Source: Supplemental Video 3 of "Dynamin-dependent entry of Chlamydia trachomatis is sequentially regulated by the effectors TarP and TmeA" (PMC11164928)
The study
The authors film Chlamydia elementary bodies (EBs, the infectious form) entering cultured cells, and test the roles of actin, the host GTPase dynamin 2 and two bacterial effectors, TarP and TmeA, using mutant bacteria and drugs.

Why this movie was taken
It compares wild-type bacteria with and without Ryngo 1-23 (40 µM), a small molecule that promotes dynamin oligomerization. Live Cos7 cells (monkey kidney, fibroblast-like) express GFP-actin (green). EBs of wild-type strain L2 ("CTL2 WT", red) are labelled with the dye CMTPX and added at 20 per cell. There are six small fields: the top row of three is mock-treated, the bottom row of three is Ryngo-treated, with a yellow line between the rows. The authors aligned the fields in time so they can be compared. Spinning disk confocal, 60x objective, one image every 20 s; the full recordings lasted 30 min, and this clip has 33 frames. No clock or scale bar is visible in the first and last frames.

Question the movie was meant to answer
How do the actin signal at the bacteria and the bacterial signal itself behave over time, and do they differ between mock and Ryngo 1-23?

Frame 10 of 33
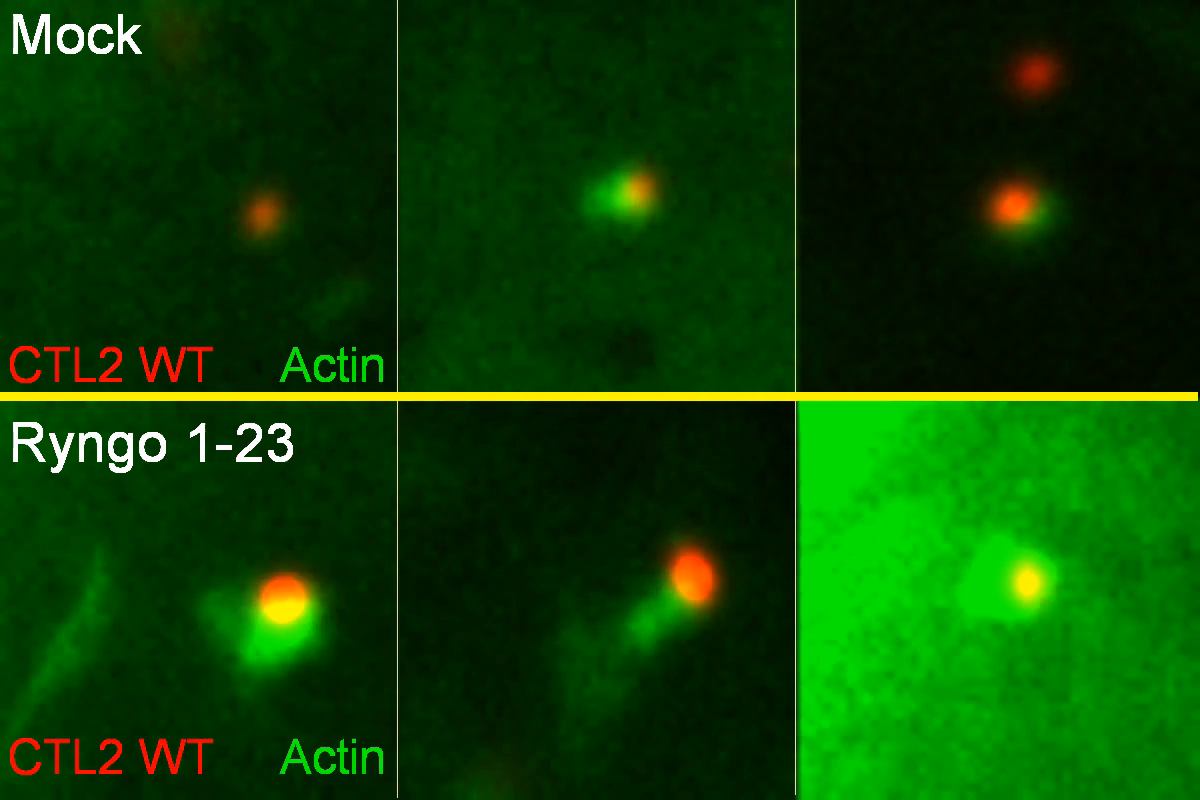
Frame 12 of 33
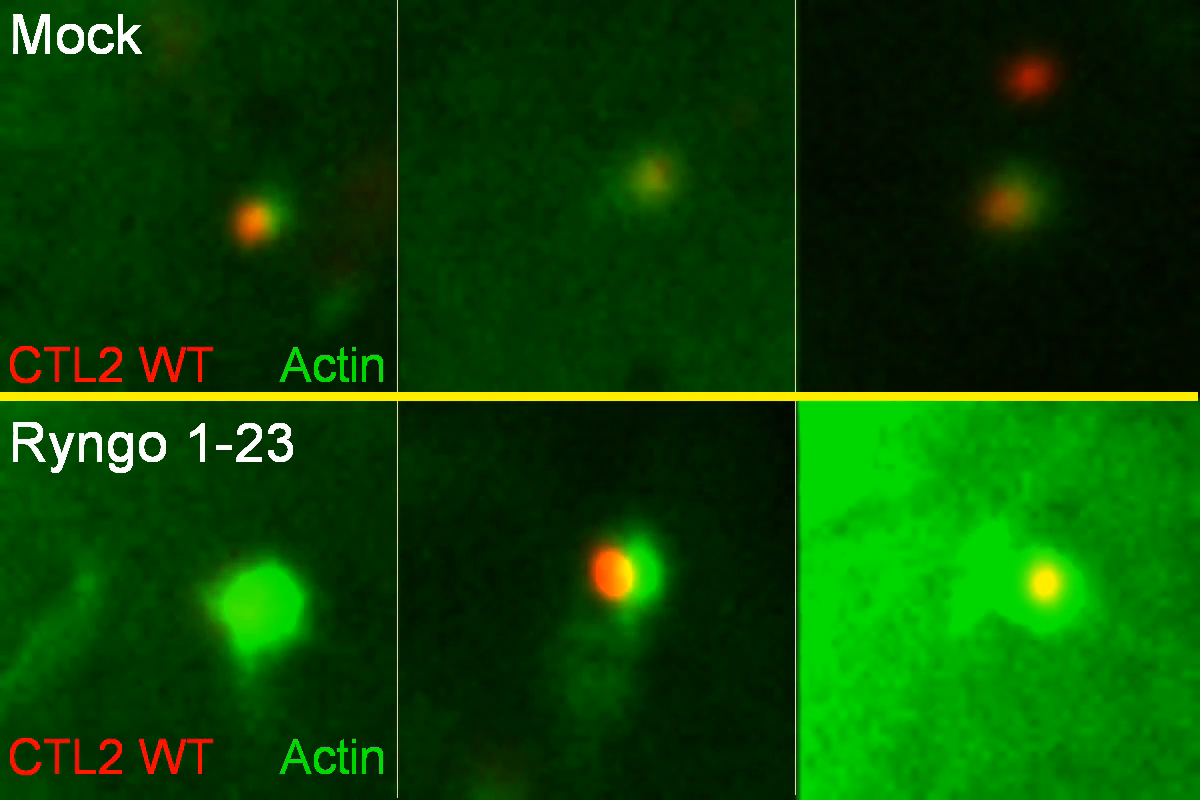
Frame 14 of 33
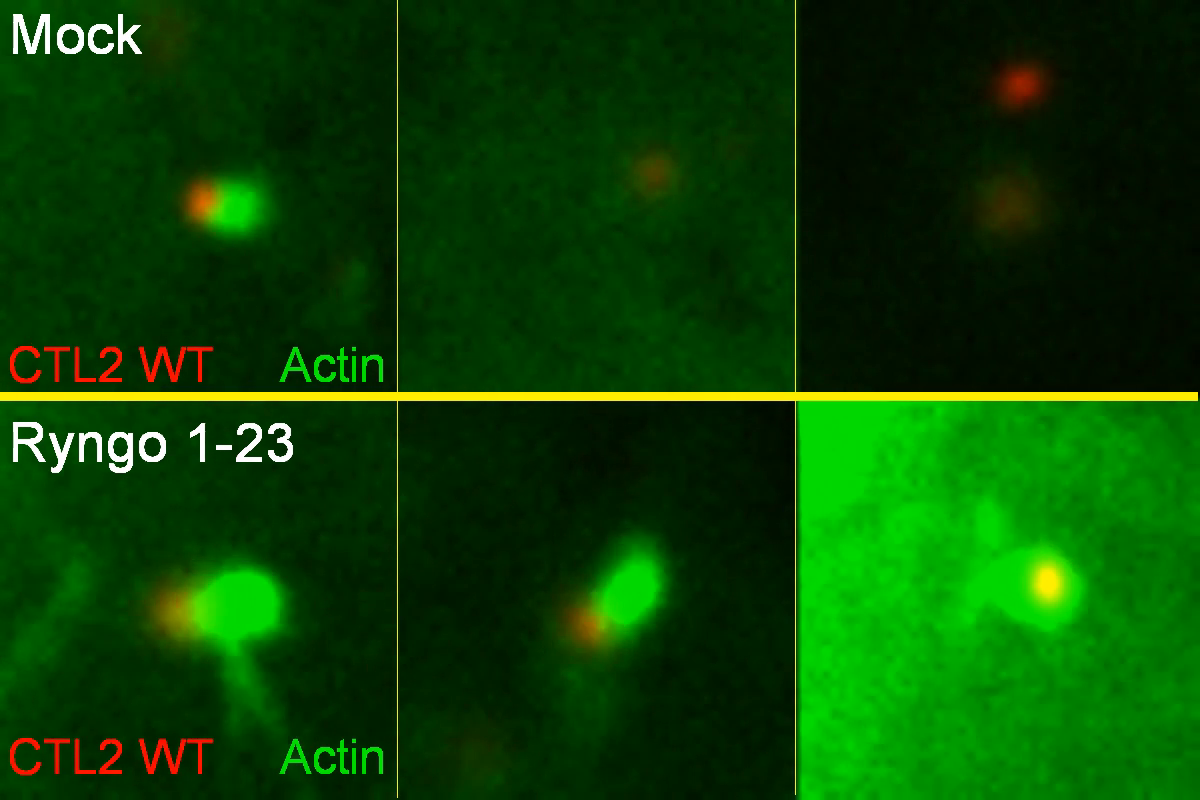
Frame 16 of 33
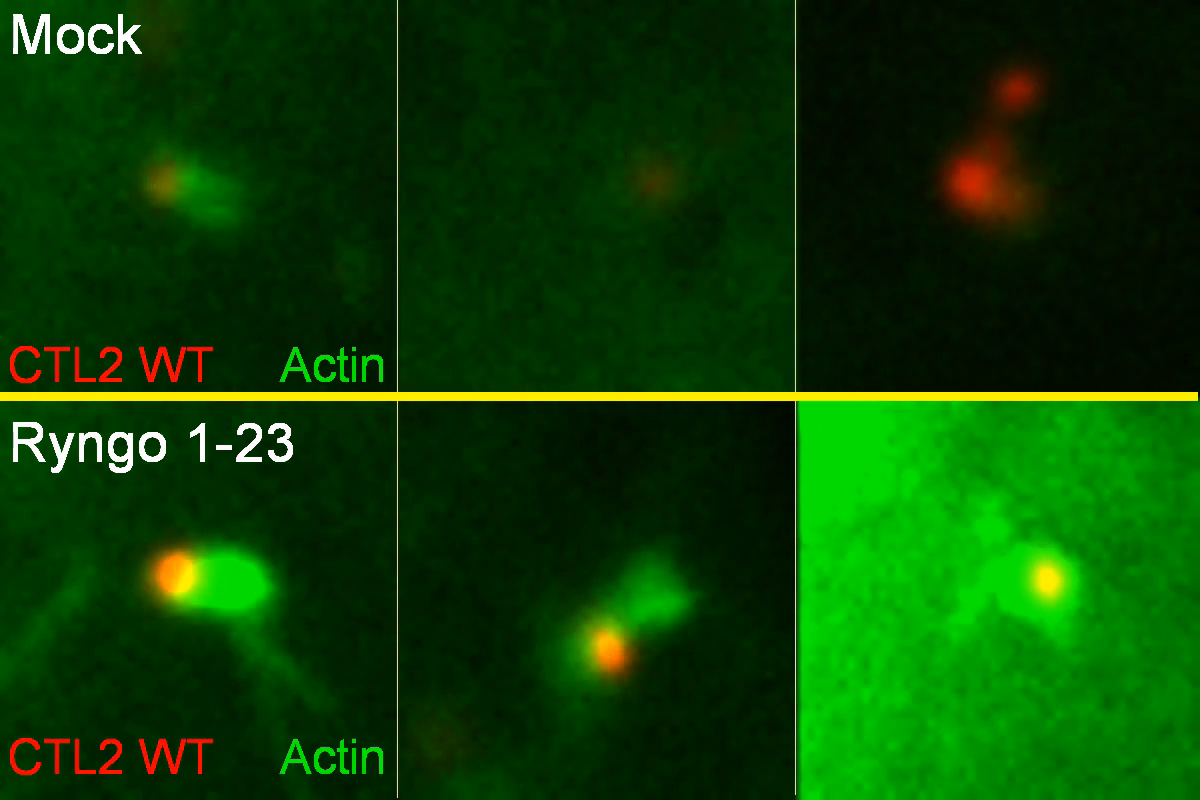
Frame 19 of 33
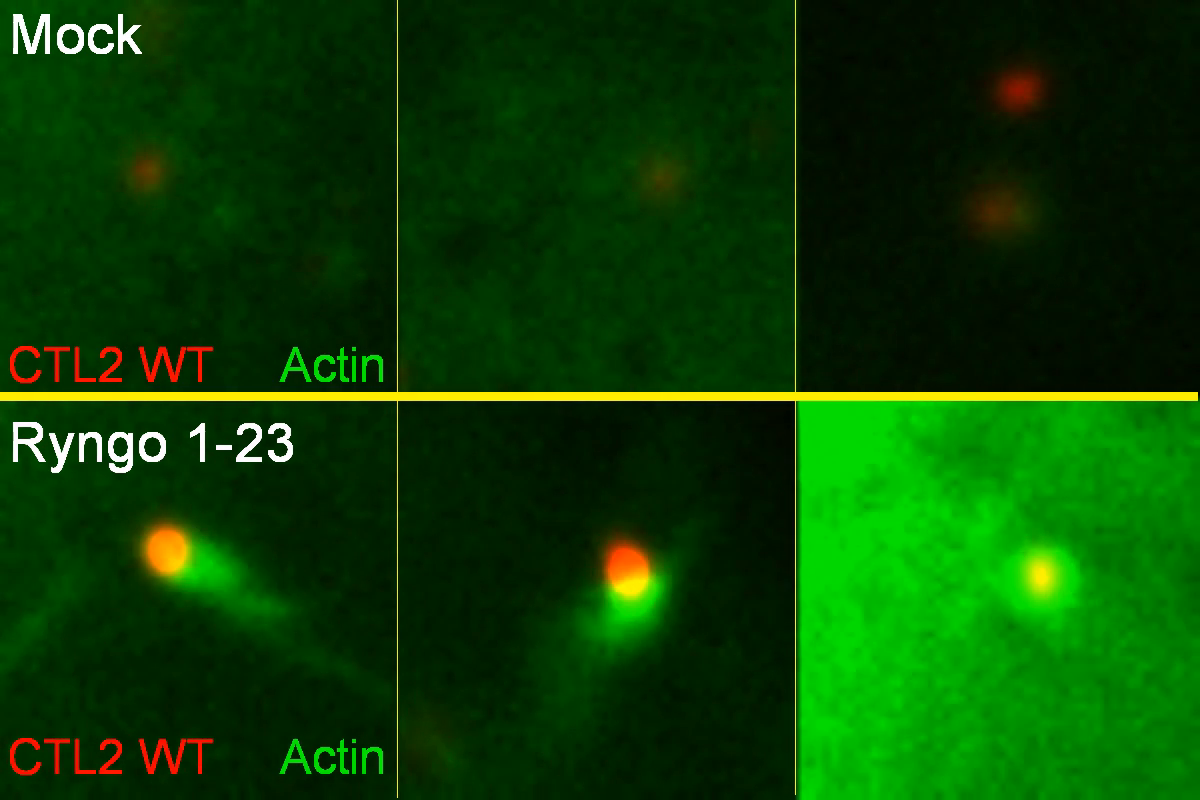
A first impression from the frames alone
Actin changes sides each time the EB reverses or turns, giving back-and-forth and turning motion. Seen: the EB moves away from a stalk of actin up to frame 10. By frame 11 actin lies on the opposite flank and the EB moves back the way it came until frame 15. By frames 16-17 new actin sits on the side it was heading for, while the old mass splays, and the EB returns. Over frames 20-25 the actin swings round as the path curves. At least two full polarity switches occur within about 2 min. Inference: repeated symmetry breaking of an actin coat around an EB that is still signalling, rather than one entry cycle. Each switch completes within a single 20 s interval, so the order of cause and effect is not resolved. An EB on a waving protrusion or a late green channel could give part of this. At the first Ryngo EB the actin stays well separated from an almost stationary EB (frames 14-17), which a simple channel delay does not explain.

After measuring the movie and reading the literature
Actin trails entering Chlamydia and follows their reversals
In this movie one drug-treated Chlamydia shuttles back and forth and its actin patch ends up on the side it has just come from after each turn, but the images cannot show whether actin pushes it, and only one bacterium did this twice.

What could not be tested comes first. The images cannot show whether actin moves the bacterium: that needs simultaneous fast imaging, a membrane marker and an acute actin inhibitor. The timing that can be measured speaks against actin leading.

The observation itself holds. In the second Ryngo field the elementary body moves away from an actin stalk until frame 10, comes back until frame 15, returns until frame 19 and then curves left. Its actin lies at lower left, then upper right, then left, and finally swings round. Actin is behind the step just taken in 16 of 18 usable frames, with or without correction for red bleed-through. Each flip passes through a transitional frame (11 and 16), so it takes about two intervals rather than one.

Two reversals with side switches occur in 1 of 4 tracked wild-type fields, one occurs in the first Ryngo field, and none is clear in 2 mock fields or in 3 fields of Video S2. Trailing without reversal is broader: it appears in both mock fields tracked and in all three S2 fields, where colours are reversed. With so few fields nothing can be said about drug dependence.

Several measurements count against propulsion by repeated symmetry breaking. In all 3 clear reversals actin was still on the side the bacterium then moved toward, just before it turned. Actin lies behind the next step in only 11 of 18 frames. It correlates better with the step already made (-0.81) than with the step to come (-0.39). Actin left behind, a waving protrusion or recoil would look similar, and dimming in frames 14-15 shows movement in depth.

A delayed green channel is a serious rival. A lag of 0.5-0.75 frame improves the fit in this field, and a one-frame shift reduces the trailing score to -0.30. It does not explain everything: best lag differs among fields, offset exceeds a full step in 11 of 19 frames, and the first Ryngo bacterium keeps its offset while nearly still.

The paper uses the movie for actin persistence and delayed uptake. Its Ryngo kymograph in Fig. 6e shows an undiscussed early zigzag. I opened Figs. 1, 2 and 6; Fig. S1 and Figs. 3-5 and 7 stayed unopened. The nearest paper, PMC5955597, describes tail-like actin and suggests surfing for Chlamydia; EPEC and EHEC surf on pedestals along non-straight paths. What is left as new is one bacterium whose actin changes sides twice as it reverses: a new case of a known kind, cause untested.

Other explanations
1. Channel delay or export offset (about 20%): FOR, 0.5-0.75 frame lag in Ryngo 2; a one-frame shift cuts mean offset 29 -> 21 px and mean cos to -0.30. AGAINST, lag differs by field (Ryngo 1 1.25-1.5; mock 1 0.75; mock 2 -0.25 to 0.5); offset exceeds the whole step in 11 of 19 frames; Ryngo 1 keeps 24-34 px offset in f16-20 while moving 3-13 px per frame. Acquisition order not found in the Methods passages read. A delay may exaggerate the pattern.
2. EB and actin carried by a protrusion waving through the focal plane (about 25%, may coexist): FOR, dimming in f14-15, a stalk and spike in f10 and f16-18. AGAINST, a compact blob that changes sides. Not excluded.
3. Actin left behind while the EB is moved by something else, or elastic recoil on a tether (about 30%): FOR, actin is still ahead before each of the 3 clear turns, and actin after the step is the better correlate. AGAINST, new rims on the opposite flank.
4. Drift or repeated frames (<5%): checks.
5. Red bleed-through (<5%): correction does not change the result.

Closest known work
PMC5955597 (nearest, opened, passages): C. trachomatis entry foci include filopodia, cup, tail and ring-like actin; the authors suggest filopodial capture and surfing precede entry. Same: one-sided or tail actin at EBs. Left as new: actin switching sides as one EB reverses.
PMC11164928 (source, opened): prolonged actin with Ryngo; kymographs show lateral displacement; no polarity analysis.
PMC4336559 (opened, passages): EBs carry a polar T3SS array facing the host membrane and are caught by filopodia; structural snapshots.
PMC5557606 (opened, passages): EPEC/EHEC surf on pedestals, mean 0.36-0.39 and maximum about 4.2 um/min, directional persistence just over 0.4, so non-straight paths are ordinary for pedestal motility; other bacteria.
PMC12203932 (opened, passages): TarP/TmeA review, no motility in passages read.
Title and opening only: PMC2738636 (actin symmetry breaking model), PMC3236215 (dynamin 2 and Listeria comets).

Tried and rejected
Channel-lag fit: lag not common to all fields, so a single export shift is rejected as the full cause, but not as a contributor. Circular-shift null: not discriminating in short persistent tracks (minimum -0.85 in Ryngo 2, -0.84 in Ryngo 1, mean -0.88 in mock 2), no p value claimed. EB's own green signal as delay test: Ryngo 3 saturated, Ryngo 2 f4-6 inconclusive. Pixel size not recoverable, so no speeds given. Ryngo 2 after f25-26 discarded, red too weak. My earlier draft counted mock 1 as a side switch; withdrawn because its pre-turn actin is near background.

